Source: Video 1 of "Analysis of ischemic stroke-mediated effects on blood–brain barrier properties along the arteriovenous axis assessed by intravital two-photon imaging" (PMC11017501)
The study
The authors set up a protocol to induce ischemic stroke in mice through a cranial window and to image the brain vessels in the living, isoflurane-anaesthetised animal over the following hours and days. The cortical branch of the middle cerebral artery (M2CA) is targeted with a green laser (540 nm, 20 min) after injection of the photoactivatable dye rose bengal.

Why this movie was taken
It documents the targeted artery and its surroundings about an hour after stroke induction. It is a single-panel, greyscale epifluorescence recording from a monochrome camera, not a two-photon stack. Grey is Claudin5-GFP, cytosolic GFP in endothelial cells, which form the vessel walls; this reporter does not label blood. The yellow dashed line outlines the M2CA; red arrows are the authors' marks for direction of blood flow. The printed clock counts minutes after stroke induction (caption: 60-65 min). There are 301 frames; the frame interval is not stated. The caption gives a 100 µm scale bar, not evident in the frames seen.

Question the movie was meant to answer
What is the state of blood flow in the M2CA and in nearby vessels at this time after stroke induction?

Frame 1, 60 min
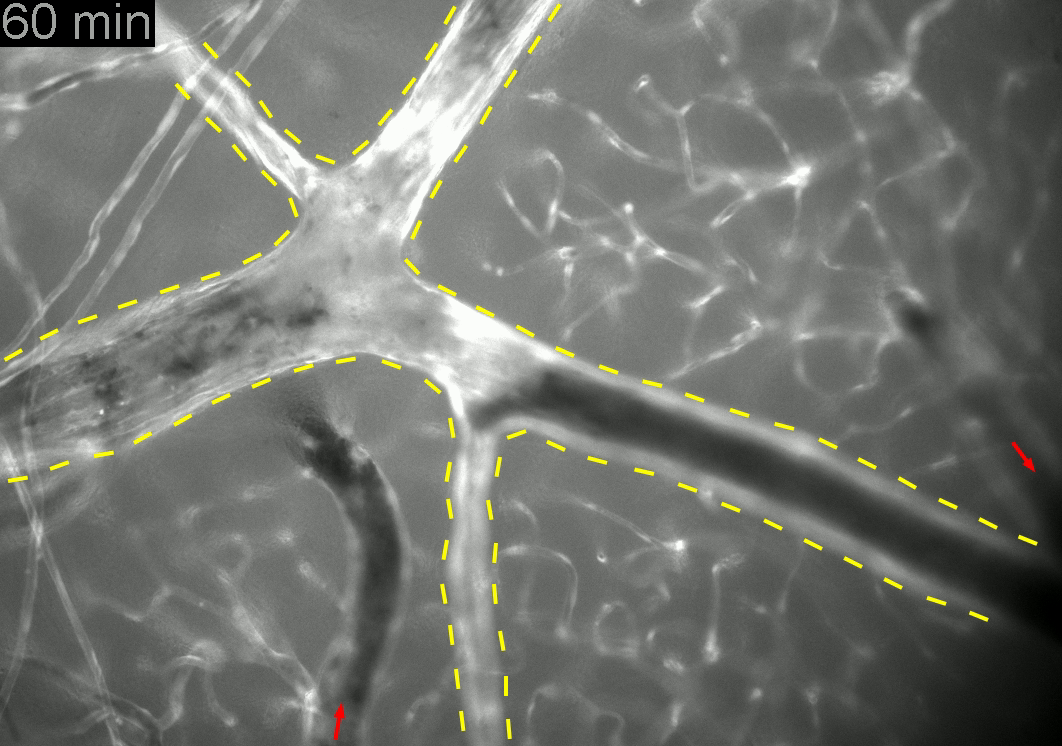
The M2 branch of the middle cerebral artery feeds the cortical surface here, its branches supplying penetrating arterioles and the fine capillary network visible around it; veins then drain the blood. Claudin5-GFP marks the endothelium, and elongated streaks along the artery fit arterial endothelial cells aligned with flow. Blood is unlabelled, but haemoglobin absorbs light, so packed red cells appear as a dark core. Illuminated rose bengal is known to generate singlet oxygen, which injures endothelium and triggers platelet adhesion. The movie asks whether the resulting block still holds after an hour, and whether neighbouring vessels still flow.

At 60 min the M2CA looks obstructed. A dense red-cell column fills one branch but ends abruptly at the junction, while the junction and the other branches lack such a core, and the broad trunk holds only dark patches. Probably a platelet- and fibrin-rich clot fills these segments, with trapped red-cell clumps; plasma without cells or a narrowed lumen could also look pale. The endothelial lining remains visible, though its function cannot be judged from this.

The curved vessel nearby, perhaps a vein, is filled with blood, and the authors' arrow marks flow there. A single frame cannot separate moving from stagnant blood, so the dark M2CA branch may be static.

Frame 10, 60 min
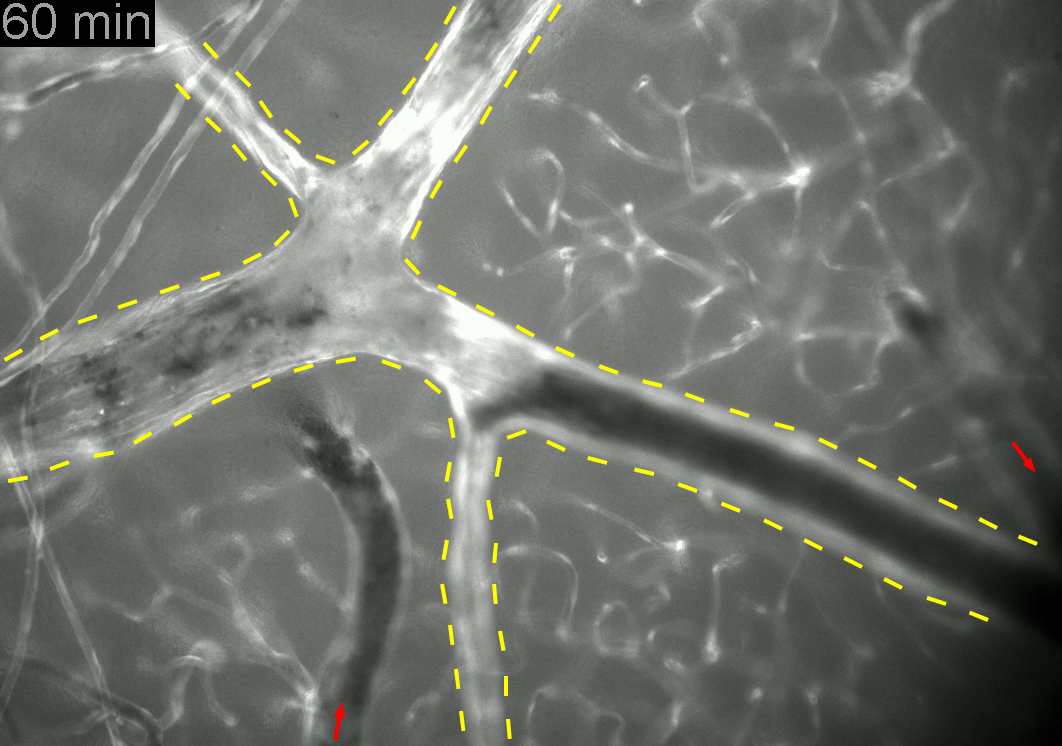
Blood is probably still moving through the curved vessel beside the artery, and one small M2CA branch is not fully static either. Within the curved vessel, the fine mottling of the red-cell column rearranges from frame to frame between walls that hold still, as expected when passing red cells and plasma gaps change the local light absorption. The pattern changes too much between frames, about a second apart, for direction or speed to be followed, so the arrow remains the guide to direction. The frayed dark end near the trunk persists, perhaps where the vessel dives or branches out of focus.

In the M2CA, the dark patches in the trunk keep their shape and place, and the red-cell column still ends at the same boundary by the junction. Flowing blood would be expected to displace loose clumps, so these are probably red cells held in a clot or stuck to the wall. The small side branch behaves differently: faint darker packets slide along its pale lumen away from the junction, so a thin trickle of red cells probably passes there. The fixed end of the column therefore does not mean that nothing leaves it; red cells could be slipping out at the side-branch mouth.

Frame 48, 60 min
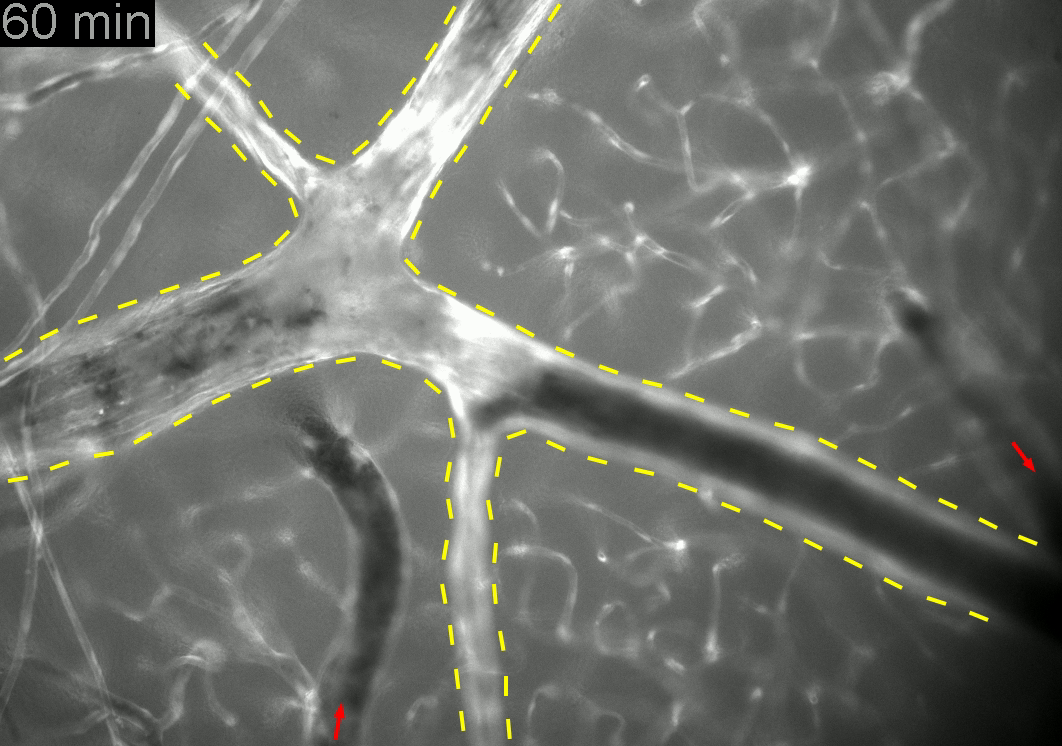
The M2CA trunk and junction stay blocked through this interval, but a trickle of red cells probably still runs along the small side branch, and vessels on either side carry blood. Faint darker packets keep sliding along that branch away from the junction and become slower toward the end. The main red-cell column keeps its abrupt end, yet its faint internal texture creeps slightly toward the junction, so it may feed the trickle through its tapered tongue at the side-branch mouth. The branch looks pale because few red cells enter it at a time, not because flow is absent. The patches in the trunk stay put.

The slender vessel beyond the capillary bed, where the authors also mark flow, now shows a somewhat clearer dark track leading from its dark spot toward the arrow. More red cells in its lumen would absorb more light and explain this, suggesting uneven red-cell supply. The curved vessel's column continues to change its mottling, supporting ongoing flow there. The capillaries keep their pattern, but their GFP-labelled walls cannot show whether they are perfused.

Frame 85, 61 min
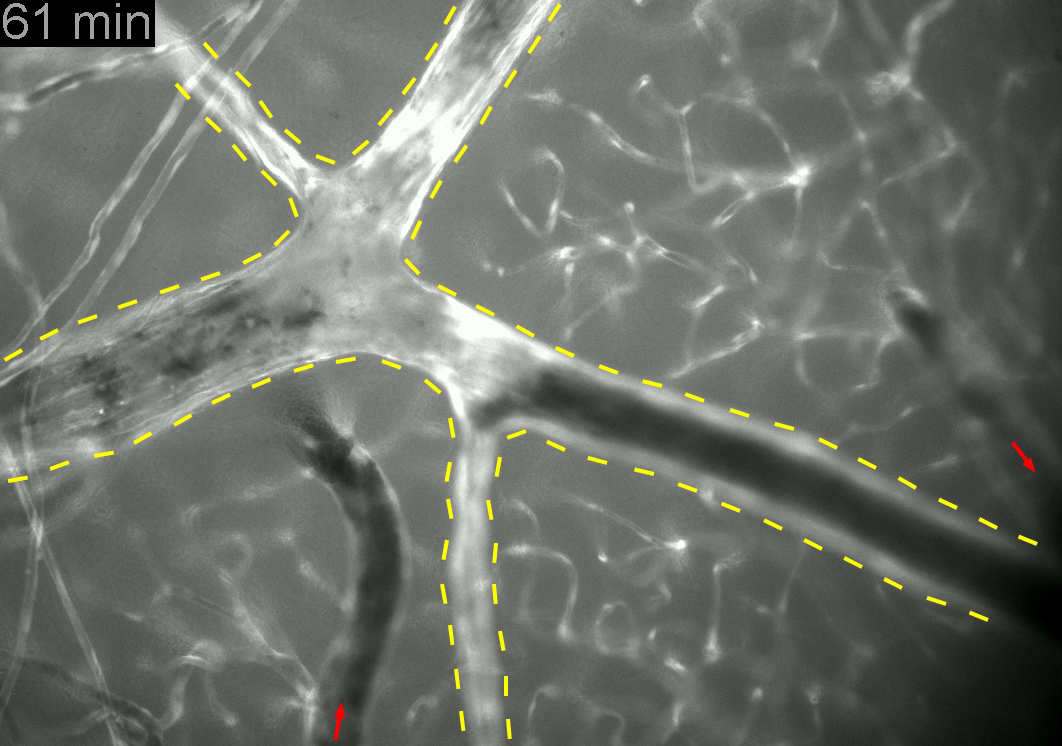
Flow in the M2CA's small side branch drops to a crawl, while neighbouring vessels keep carrying red cells. Early in this interval the darker packets in the side branch slow abruptly and then hardly advance, so the trickle past the clot is intermittent. The red-cell column's end and the trunk's patches stay fixed, as expected of a stable clot.

In the curved vessel, darker and paler streaks can now be followed as they travel from the arrow toward the frayed end. Red cells therefore move in the direction the authors mark, and slowly enough to track at about one frame per second. If the vessel dives at the frayed end, it could be a penetrating arteriole rather than the vein I suggested.

The slender vessel flickers from second to second without a lasting change: the stretch past its dark spot pales and darkens again, as expected when sparse red cells pass quickly. A faint vessel from higher on the same side carries pale and dark streaks toward it. Flow joining a vessel and leaving along the arrow fits a venule collecting blood, perhaps together with a root rising at the spot.

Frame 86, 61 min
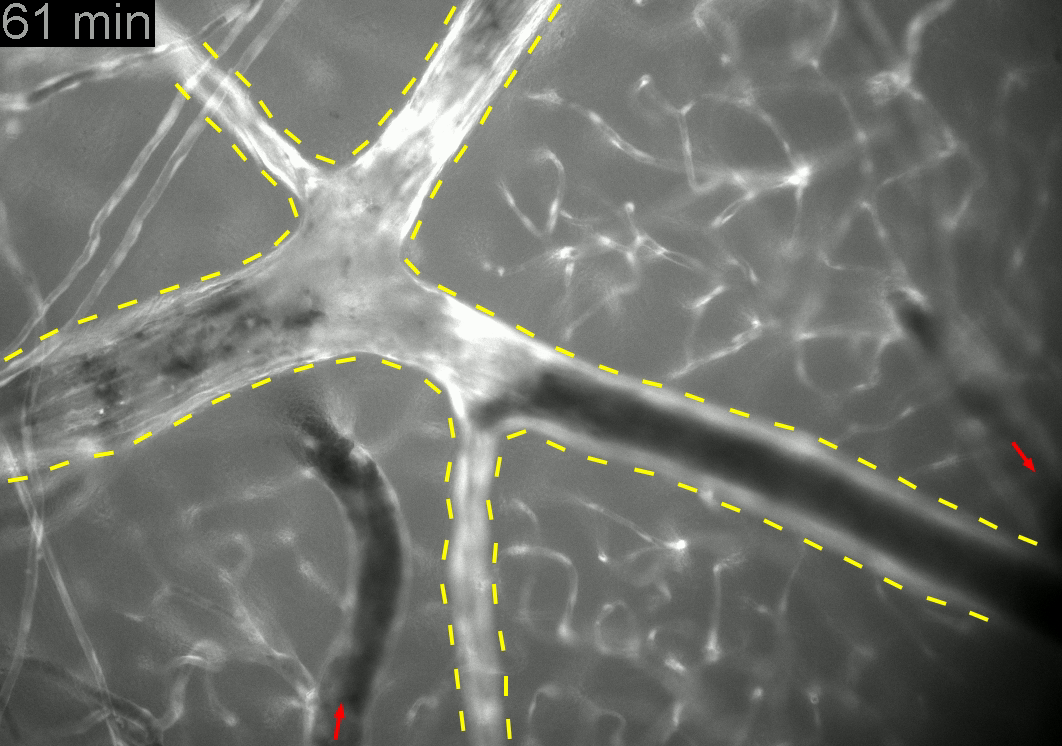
Red cells start to escape from the M2CA's dark branch into the small side branch. Just beyond the tongue of the red-cell column, a compact darker plug appears in the side branch and moves away from the junction, after a period when that branch was nearly still. Something has probably changed the pressure difference along this path or loosened cells at the mouth, but the cause cannot be seen. The trunk's patches do not shift, so this is a leak around the edge of the obstruction and not reopening of the trunk.

The dark branch could hold blood left from before the block or filled backward through collaterals. In C57BL/6 mice, leptomeningeal collaterals recruited retrograde flow within 30 min of MCA occlusion [PMC9232412]. Blood leaving the branch shows that it is not wholly sealed off, but does not reveal which end feeds it.

The curved vessel's column still shifts between walls that hold still, so red cells continue to pass. Its pale gap beside the frayed end persists. The slender vessel shows no clear change over so short a time.

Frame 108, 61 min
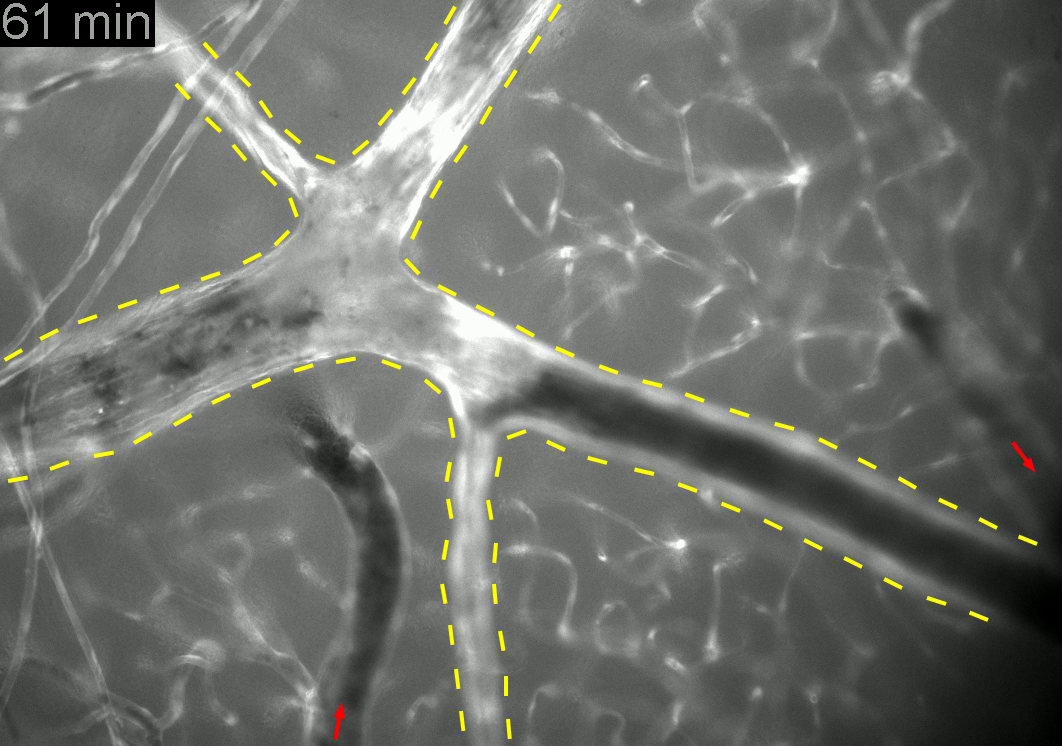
A burst of red cells runs out of the M2CA's dark branch through the small side branch. The dark plug travels the visible length of the side branch in roughly 10-15 seconds, followed by further packets, while the tongue at the branch mouth pales. At the same time the faint texture inside the dark branch creeps toward the junction, so its blood is probably being displaced along this narrow exit. If the broad trunk is the usual supply, this flow is reversed; reversed flow into MCA branches through collaterals was inferred after MCA occlusion in rats [PMC2890583]. If the dark branch is the supply, it would be a leak past the clot's edge. The trunk's patches stay put and the junction gains no red-cell core, so the main obstruction holds.

The curved vessel beside the trunk also keeps carrying red cells toward its frayed end, with mottling that travels along the arrow. Rose bengal circulates in every vessel but is activated only where light reaches it, so a tightly focused laser could spare so close a neighbour. The slender vessel stays unevenly filled.

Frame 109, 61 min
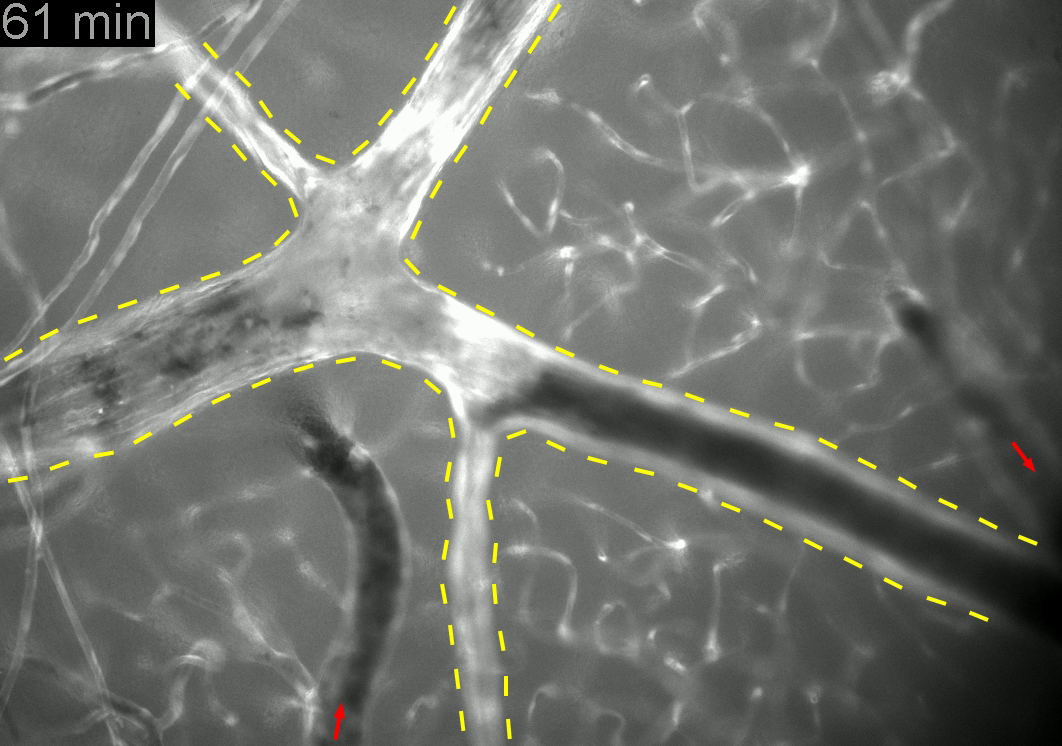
Red cells keep moving both in the curved vessel and in the M2CA's small side branch, even over this short step. In the side branch, the faint darker packets advance farther from the junction, so the leak from the dark branch continues. The main column keeps its oblique edge and part of its tapered tongue, and the trunk's patches have not moved, so the obstruction of the trunk and junction has not broken up.

Just below the bend of the curved vessel, the column remains paler along its inner side and darker toward the outer wall, so red cells are unevenly distributed across the lumen. A plasma-rich stream running beside a cell-rich one could produce this. Such streams are known both in venules after tributaries join and in arterioles downstream of a branch, so the pattern does not settle which type of vessel this is. The steady walls argue against tissue movement. The slender vessel's dark spot and broken track persist, with no clear change in its supply.

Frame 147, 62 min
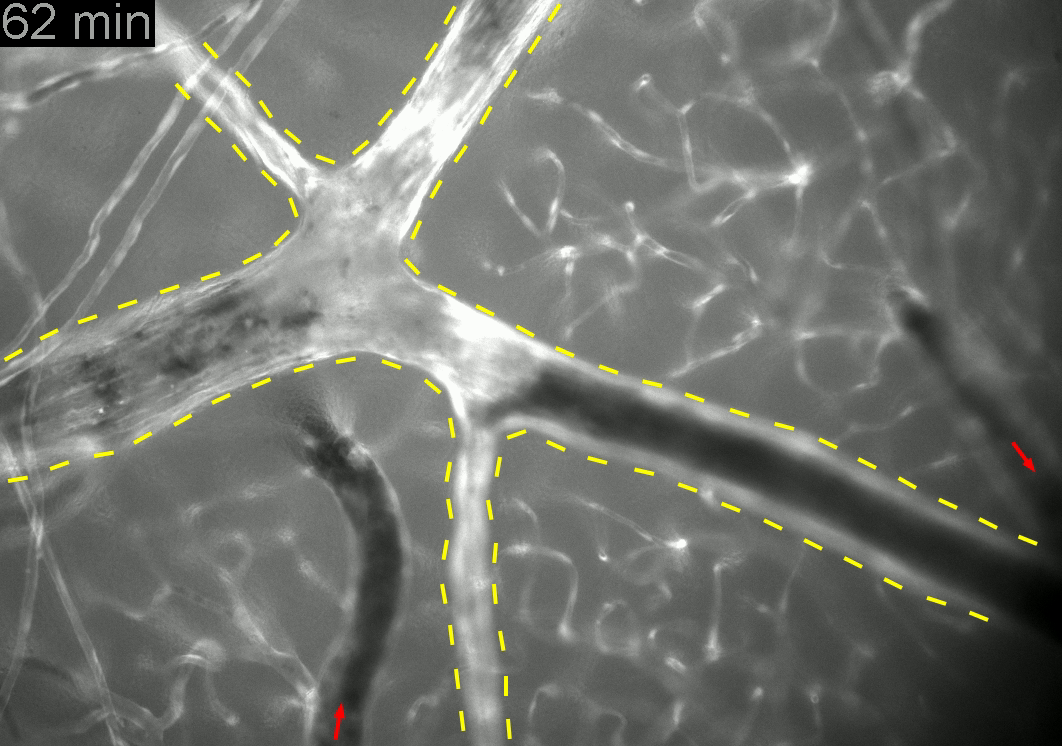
Red cells probably refill the slender vessel beyond the capillary bed, while the leak from the M2CA's dark branch runs on and then stalls. In the side branch, packets continue away from the junction for most of the first half of this interval and then almost stop. The tongue at its mouth has paled further, and the dark branch's texture stops creeping at about the same time, which supports one connected path from the dark branch into the side branch. The trunk's patches and the main column's edge hold, so the trunk does not reopen.

The stretch just past the slender vessel's dark spot darkens, so a nearly continuous track now runs from the spot toward the arrow. A denser run of red cells would absorb more light and look like this. Late in the interval, a darker front also moves down the faint vessel that joins it from higher on the same side, so red-cell content rises in more than one inflow.

In the curved vessel, mottling keeps travelling toward the frayed end, and the paler inner side partly fills in as the column becomes darker.

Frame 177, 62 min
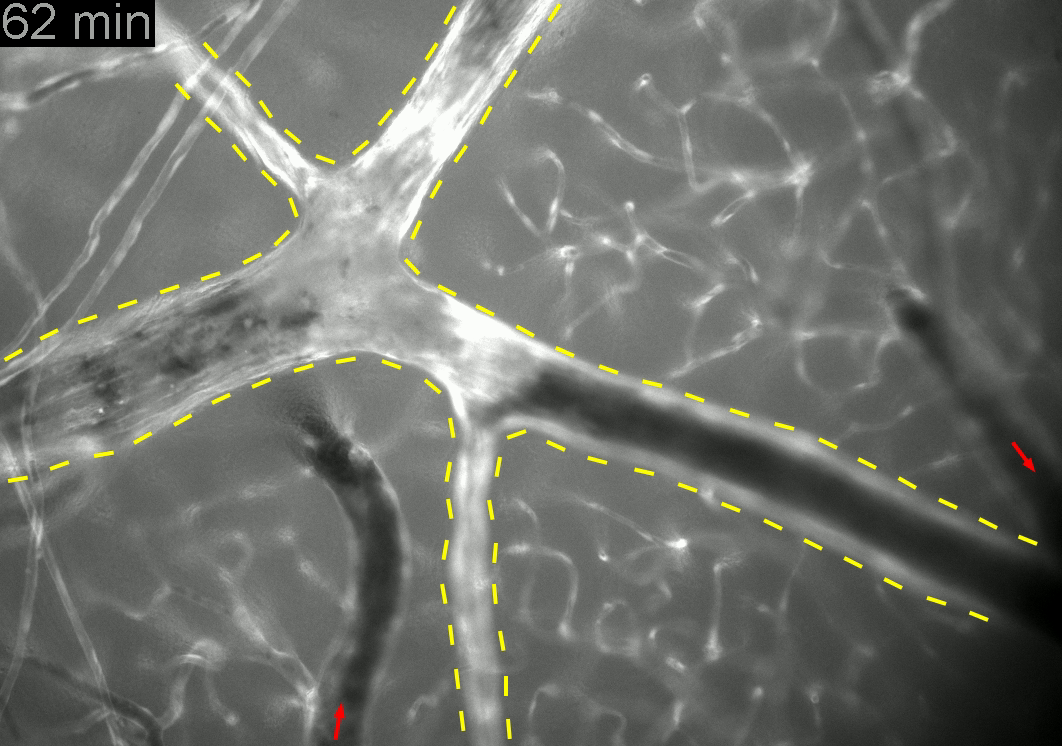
Blood in the M2CA's small side branch stays nearly still for most of this interval and then starts moving again. In the last few frames a new dark plug leaves the branch mouth and runs away from the junction, so the leak from the dark branch works in bouts. Between them, the tongue and the dark branch's texture hardly change. The trunk's patches stay fixed.

Red-cell supply to small vessels nearby also fluctuates. In the slender vessel beyond the capillary bed, the track past the dark spot pales partway through, then darkens into its densest column so far, and the spot darkens with it. Slower passage or more red cells could both do this; streaks in the faint vessel joining it also move more slowly than before. Its cause cannot be seen; low upstream pressure or red cells dividing unevenly at capillary junctions are possibilities.

A thin vessel on the far side of the curved vessel regains a long dark core after being mostly pale, so red cells have probably entered it again. The curved vessel's mottling keeps moving toward its frayed end, somewhat more slowly.

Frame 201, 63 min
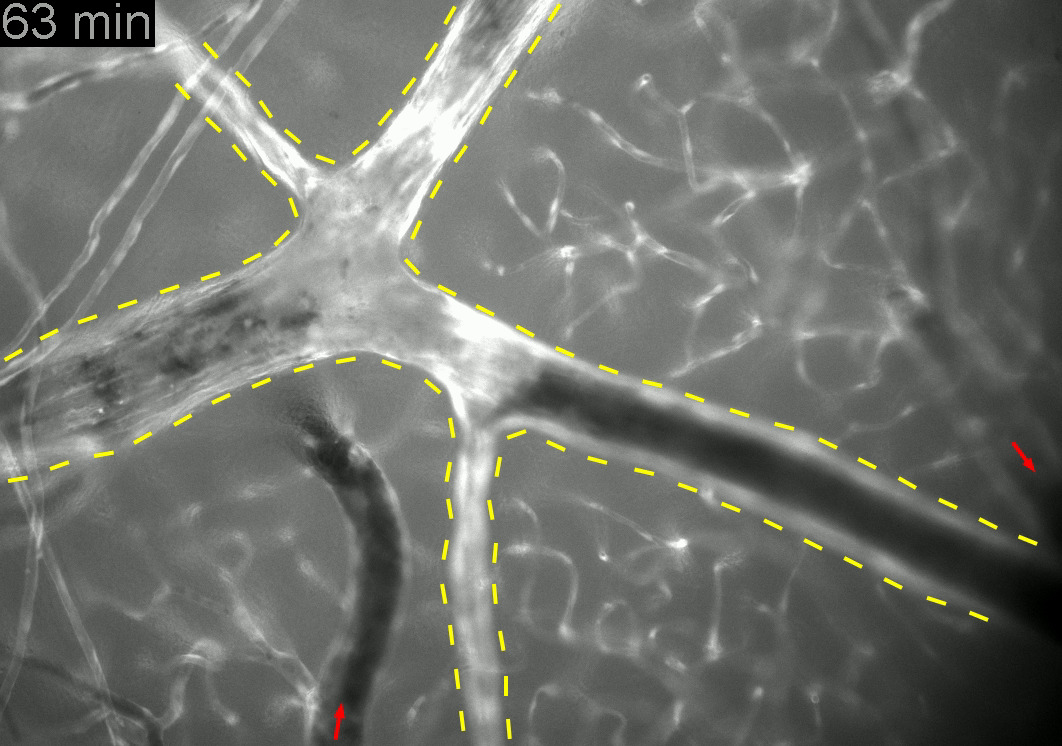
The streams that meet in the slender vessel beyond the capillary bed rearrange, and the new pattern lasts. Early in this interval the pale lane beside the track from the dark spot becomes darker, while the dense segment nearer the arrow thins and spreads across a wider lumen. Blood from the spot and from the faint vessel that joins it probably run side by side here, so a change in their relative flow would shift the boundary between them. Streaks in the joining vessel do move slowly at this stage, which fits the spot's stream taking more of the lumen. In the last frame the spot itself fades to a smudge; a single frame could be one cell-poor gap passing, so it does not show that the vessel emptied. That the spot can pale at all argues against a fixed clot or pigment.

The M2CA's second bout of leakage continues: packets run along the side branch away from the junction and then slow, and the tongue at its mouth pales almost completely. Its red cells have probably washed into the side branch. The trunk's patches hold, so the trunk stays blocked. The curved vessel's red cells still move along its arrow, more slowly.

